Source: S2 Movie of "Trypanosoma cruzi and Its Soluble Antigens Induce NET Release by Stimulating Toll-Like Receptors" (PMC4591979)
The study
The authors study how human neutrophils and the parasite Trypanosoma cruzi (Y strain) interact, focusing on neutrophil extracellular traps (NETs: released DNA carrying histones and granule proteins), and test whether contact with NETs affects the parasite.

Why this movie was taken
It belongs to the infection assay. Trypomastigotes were kept for 1 h in NET solution (300 ng DNA, collected from neutrophils stimulated with 25 nM PMA), then added to a monolayer of LLC-MK2 cells (rhesus monkey epithelial line) for 2 h; cultures were kept for 5 days before evaluation. A companion movie shows the control, parasites pretreated with buffer (HANKS) only. Single-panel light microscopy, no fluorescent marker. The blue arrow drawn on the image points to an infected cell. The paper identifies amastigotes in the supernatant as rounded parasites without motility; trypomastigotes are the motile, infective form. Frame interval and scale are not given; no clock or scale bar is visible.

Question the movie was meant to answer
After infection with NET-pretreated parasites, what do the host cells look like, and which parasite forms are in the supernatant, in what numbers and how motile?

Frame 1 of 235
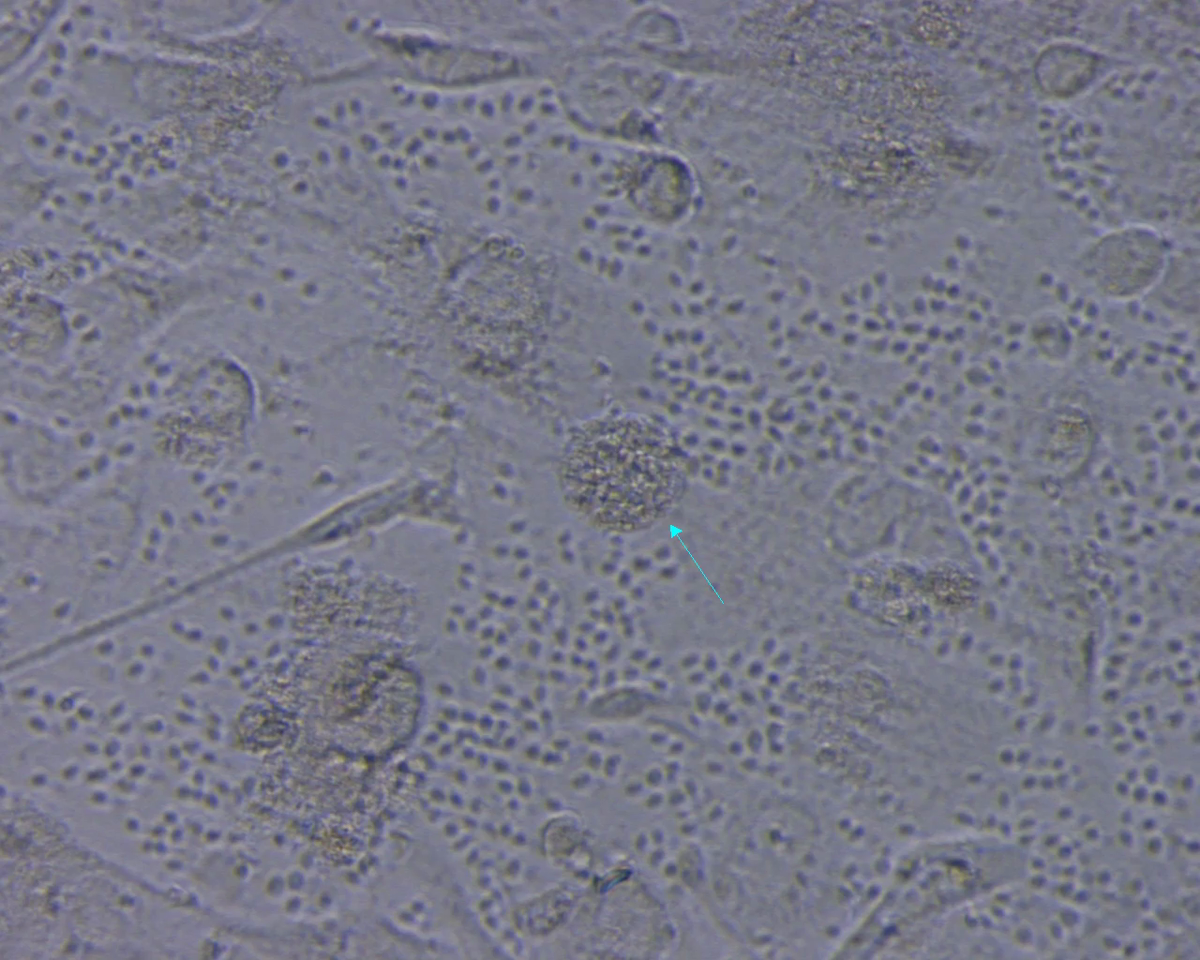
This culture shows the late stage of a *Trypanosoma cruzi* infection, with a damaged LLC-MK2 monolayer and many hundreds of small, rounded parasites around and over the cells. In the usual cycle, a motile trypomastigote enters a host cell, escapes its vacuole into the cytosol, loses most of its flagellum and divides as a round amastigote. Over several days the progeny normally elongate back into trypomastigotes, whose movement accompanies host cell rupture and spreads the infection. The experiment asks whether an hour in NET DNA, histones and granule proteins before invasion alters that outcome five days later.

The arrowed host cell has rounded up and is filled with densely packed granular bodies, consistent with a large intracellular parasite load. Neighbouring cells are granular and ragged, some probably dying, while a few remain spindle-shaped and attached. Most parasites outside the packed cell are short and round to oval, as expected of amastigotes; a few curved bodies, including one with a thin tail beside the long spindle-shaped cell's process, may be flagellates. The rounded ones probably came from cells that ruptured before their parasites had converted, although trypomastigotes can also become amastigotes outside cells (PMC6036244), and some may still lie inside thin, spread cells. So the treated parasites, or some of them, evidently still invaded and multiplied. One still image cannot show motility, and any NET effect needs the HANKS control.

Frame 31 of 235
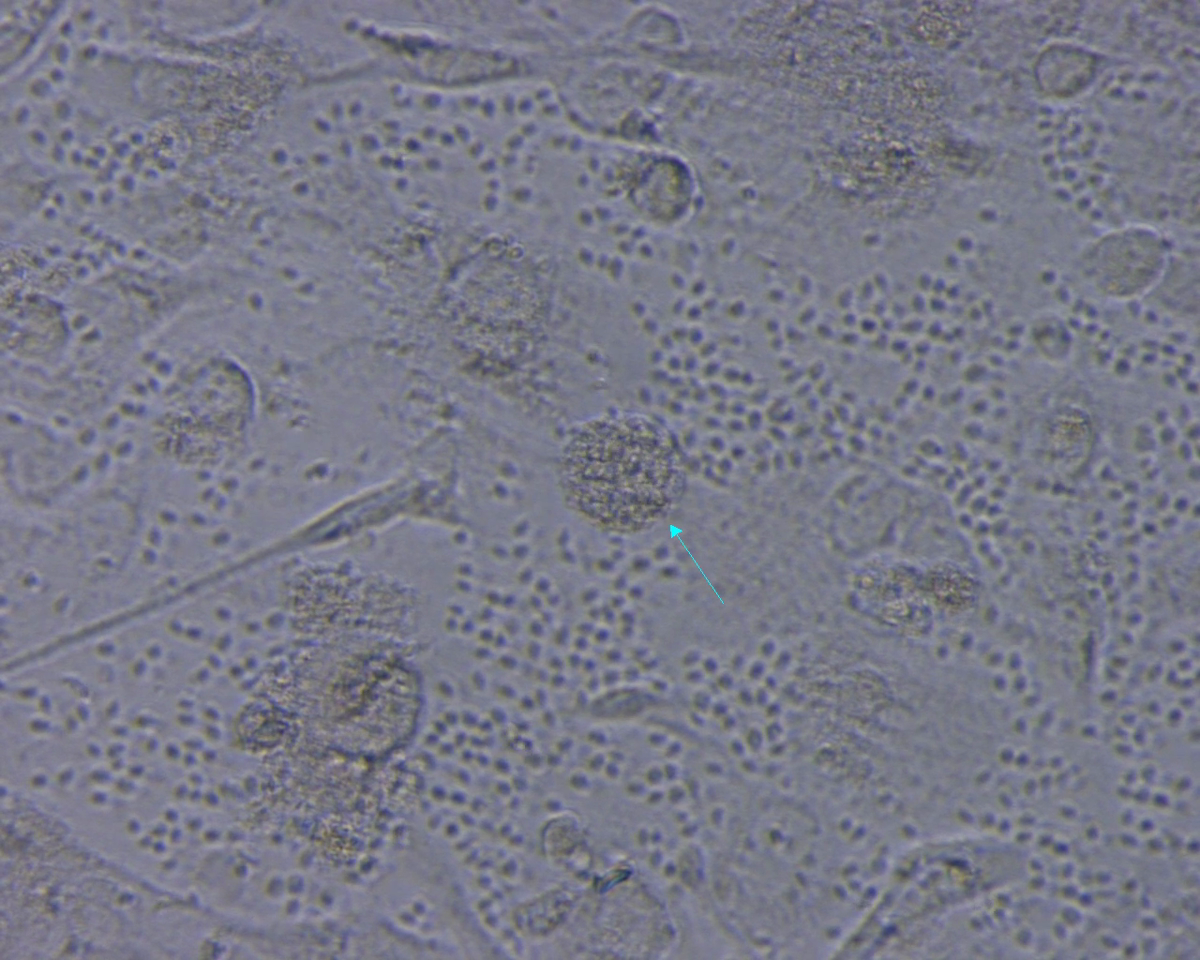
The rounded parasites behave as amastigotes should: nearly all of the hundreds around the cells hold their places and spacing. Having no long free flagellum to swim with, they settle on or in the monolayer, and their small, random shifts need only Brownian motion. Immobility alone does not show that they are dead: in other cultures the amastigote's short flagellum still beats without propelling the cell (PMC10128032).

A small minority behaves differently. At about fifteen places scattered over the field, a body keeps changing shape from frame to frame, and has done so since the start. Examples are a thin, wavy body among the still parasites between the large granular cell and the small spindle-shaped cell, two more beside the broad part of the long spindle-shaped cell, a tailed one along that cell's thin process, and one just outside the arrowed cell. They are probably trypomastigotes, or parasites still converting into them, driven by their flagella.

The arrowed cell keeps its round outline, but its packed contents change pattern in every frame while the granular cells nearby keep theirs, so focus drift cannot explain it. Parasites are probably moving inside it, perhaps some already flagellated. It has not visibly ruptured or released parasites.

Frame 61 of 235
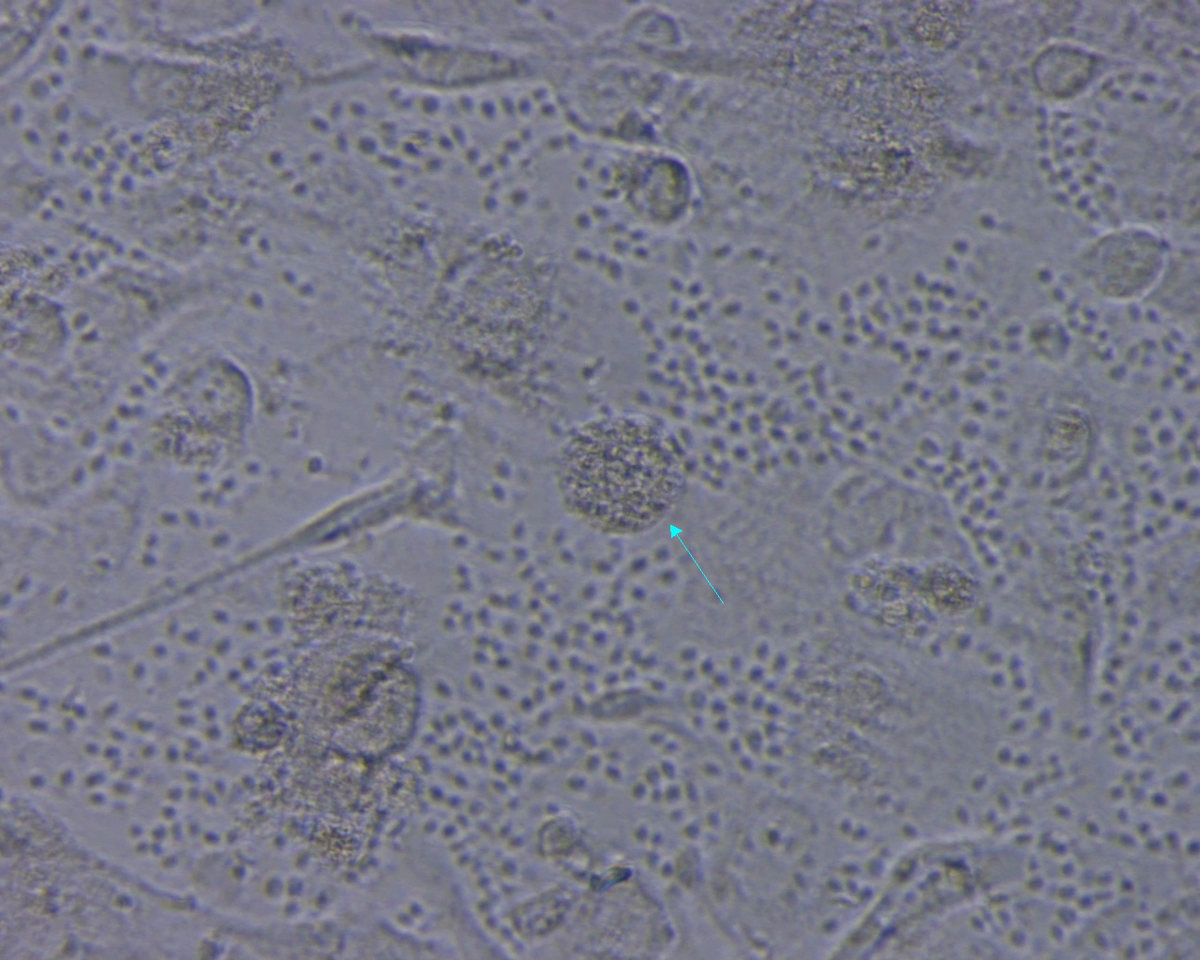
The arrowed cell is probably still a closed sac of live, moving parasites. Its granular pattern is largely replaced within about five frames, while the granular cells nearby keep the same texture and the rounded parasites beside it barely move. Focus drift and passive jostling of the kind the free amastigotes show are therefore too weak to explain it. Parasites converting to trypomastigotes would churn like this as their flagella lengthen and beat; in other cultures intense movement of trypomastigotes precedes egress from cells whose membrane is still intact (PMC8262949). The cell's outline stays closed here.

The scattered free flagellates also stay active. Beside the broad part of the long spindle-shaped cell, one goes from bent to stretched, then wavy, curled and finally compact, and its close neighbour bends too, both almost in place. In trypomastigotes the flagellum is attached along the body, so each beat bends the whole cell; these are probably tethered or only weakly propelled. Not all are fixed: near a ragged granular cell, another creeps about two of its own lengths away from where it began. The surrounding amastigote-like forms remain where they were, so non-motile parasites still dominate the culture.

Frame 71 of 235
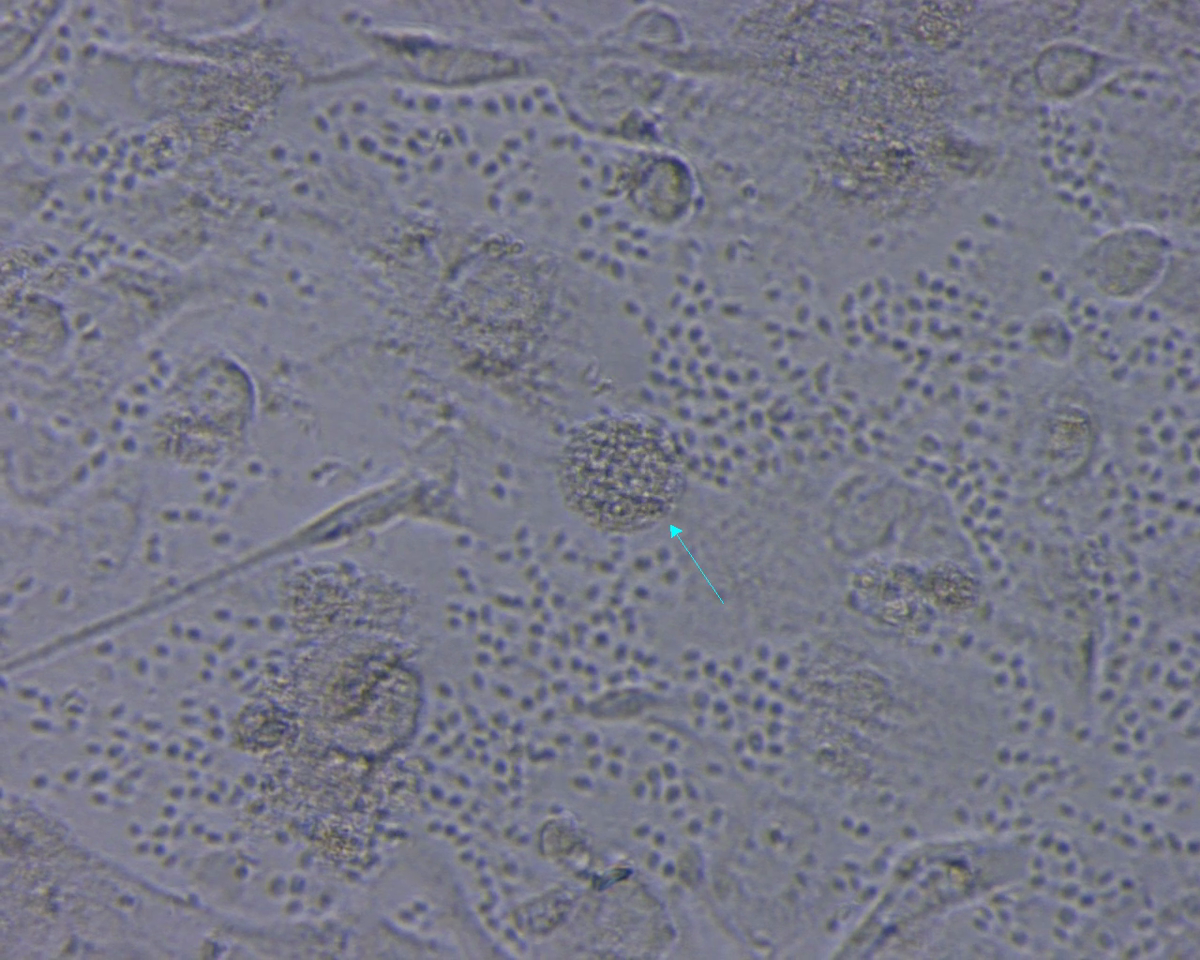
The free parasite beside the broad end of the long spindle-shaped cell is still alive and flagellated: its compact shape was only a passing posture. It curls, stretches out, draws in again and ends as a thin, wavy body, all within about one body length of where it started. Flagellar beating is probably bending the attached body without producing net travel, because the parasite is stuck to the substrate or a cell, or is weakened. A single still could therefore mistake a coiled trypomastigote for an amastigote, so movement is the safer test.

The parasite between the large granular cell and the small spindle-shaped cell also keeps bending in place. The one that had crept away near the ragged granular cell is now moving back toward its starting point, so it can travel, but it reverses within about two body lengths. The amastigote-like majority keeps its arrangement; the slight shift and smearing at the end affect the whole field, so they are not parasite motility.

The arrowed cell's contents rearrange again before that shift, and its outline holds, with no visible release. This fits continued movement inside but does not identify the parasite stage.

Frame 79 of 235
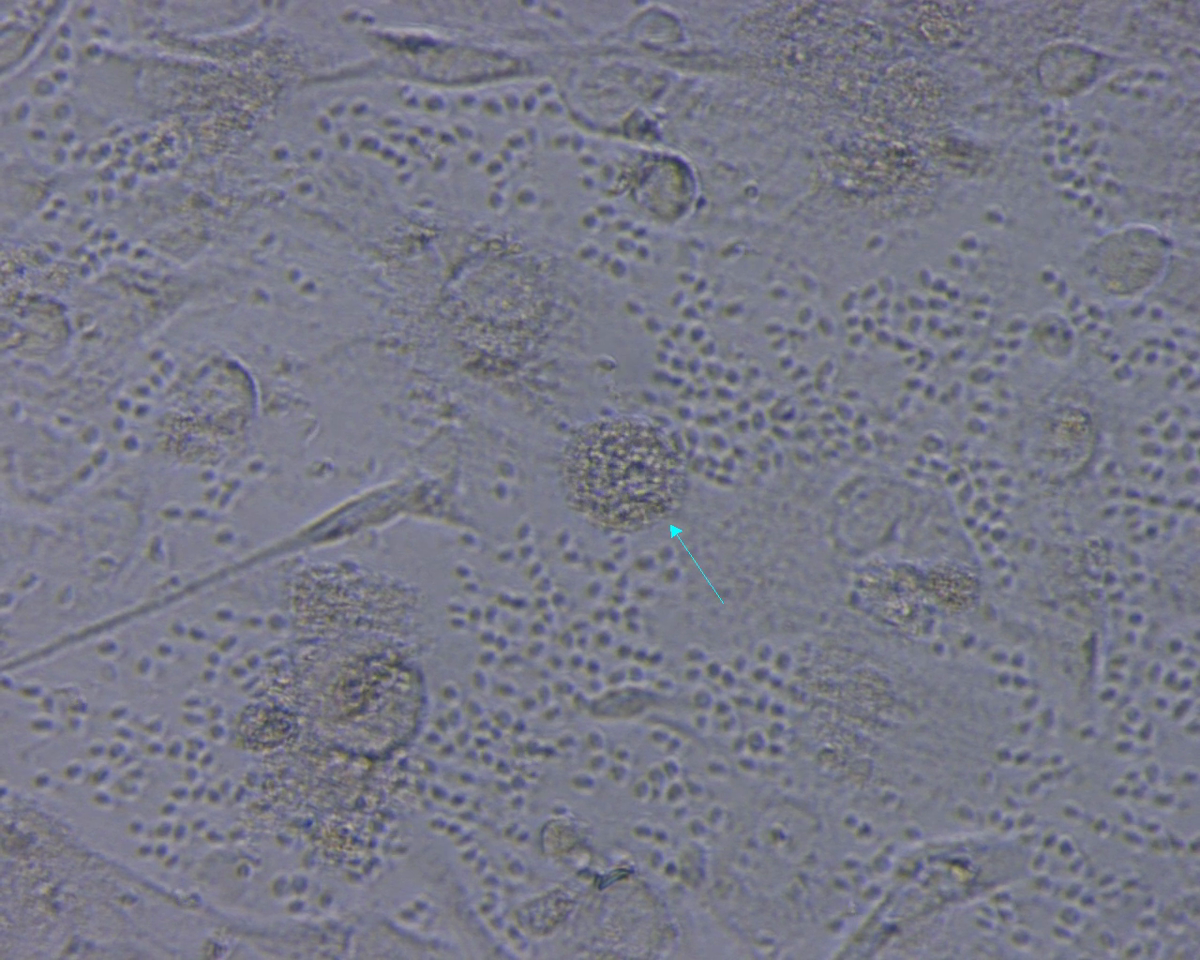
The culture stays in the same state: a mostly non-motile population with about fifteen scattered parasites still beating, most of them in place. Beside the broad end of the long spindle-shaped cell, one goes from thin and wavy to stretched, fades to a faint outline, then ends short and compact, without leaving its spot. Its posture changes within one or two frames, so the flagellum is probably beating too fast for this sampling to resolve individual strokes. The fading probably means it tilts or rolls out of focus, as a partly tethered trypomastigote might. The creeping parasite near the ragged granular cell is back close to where it started and is still flexing.

The arrowed cell's packed contents again differ from frame to frame while its border stays closed and its granular neighbours stay unchanged, so live parasites moving inside remain the best explanation. The surrounding amastigote-like parasites keep their arrangement, and no host cell visibly ruptures or adds parasites to the supernatant.

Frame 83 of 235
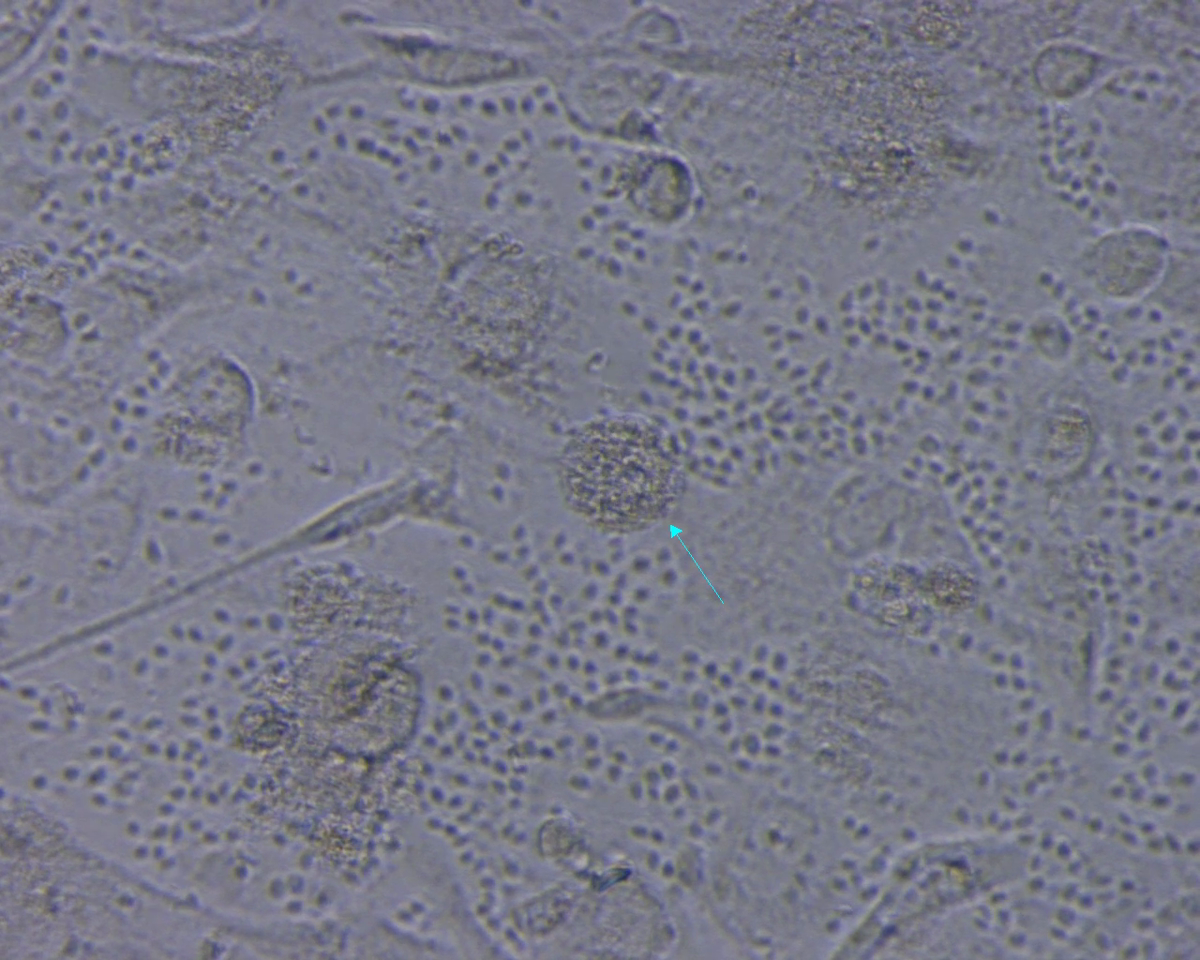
The culture stays largely non-motile, with the scattered minority of live parasites still beating, mostly in place. Between the large granular cell and the small spindle-shaped cell, a thin, wavy body stands out again among the still, rounded parasites by the end of the interval. It has remained in the same small area since the start, so its flagellum is probably bending the body without producing net travel, as in a tethered or weakened trypomastigote. The parasite beside the broad end of the long spindle-shaped cell also stays at its spot, in mostly short or curled postures.

The arrowed cell's contents rearrange again, while its border stays closed. The whole field shifts and softens slightly at the end, but the contents had already changed in the steady frames before that and change far more than those of any granular neighbour, so the parasites inside are probably still moving. The amastigote-like majority moves only with the shared shift, and I see no host cell rupture or new parasite release.

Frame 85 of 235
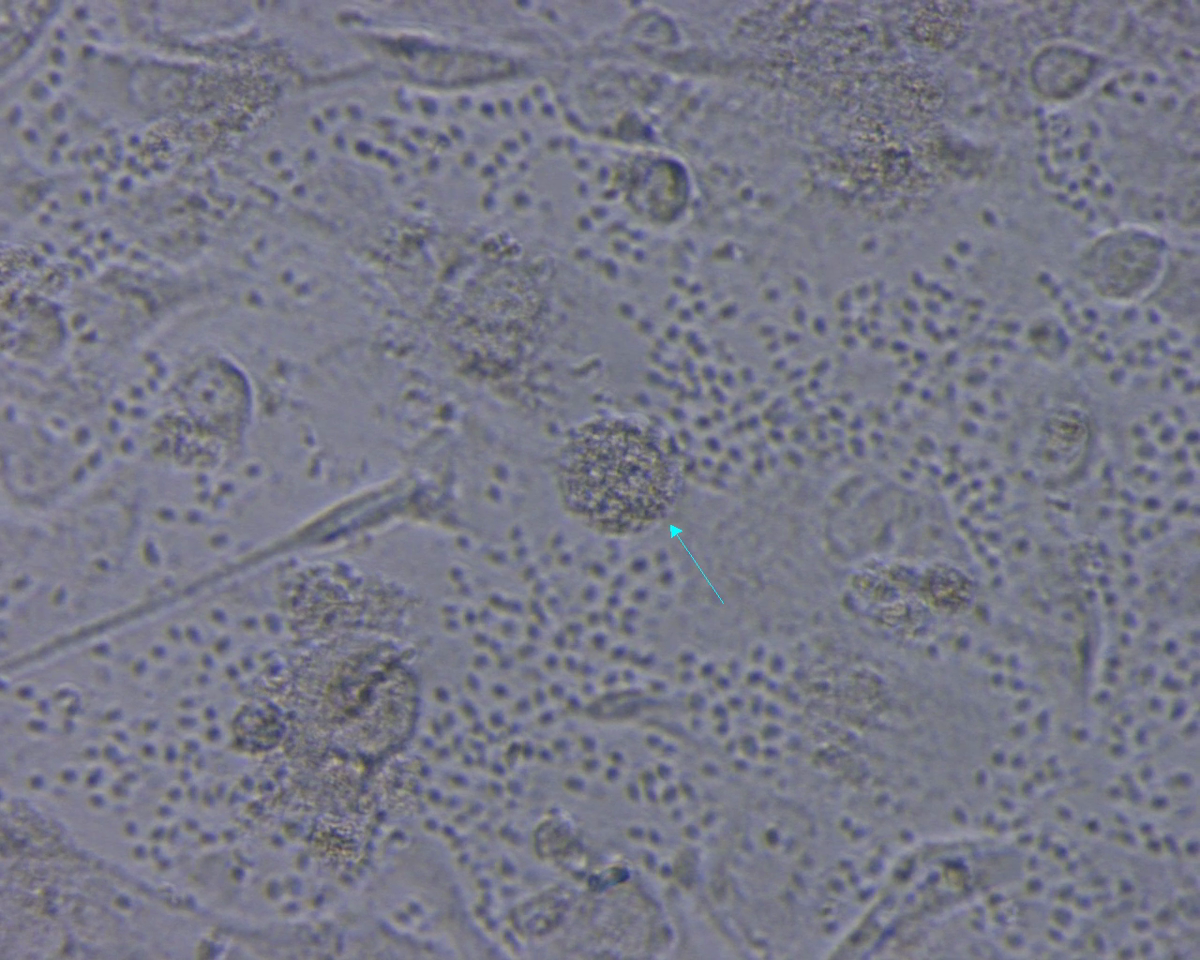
The scattered free parasites are beating their flagella, and one of the clearest lies in the gap between the arrowed cell and the granular host cell nearest it. It goes from a small curl to an extended, S-shaped body by the end, shifting by no more than about its own length. That waveform is hard to explain by drift and fits a trypomastigote, or a parasite still converting into one. A second, smaller bent body lies between it and the arrowed cell's edge; it is probably another flagellate.

Beside the broad end of the long spindle-shaped cell, the parasite opens into a crescent, then folds into a short bend. The one between the large granular cell and the small spindle-shaped cell goes from thin and faint to compact, probably by coiling or rolling.

The amastigote-like majority keeps its arrangement apart from a small shared shift and focus change. The arrowed cell's contents rearrange again inside a closed border, with no visible release.

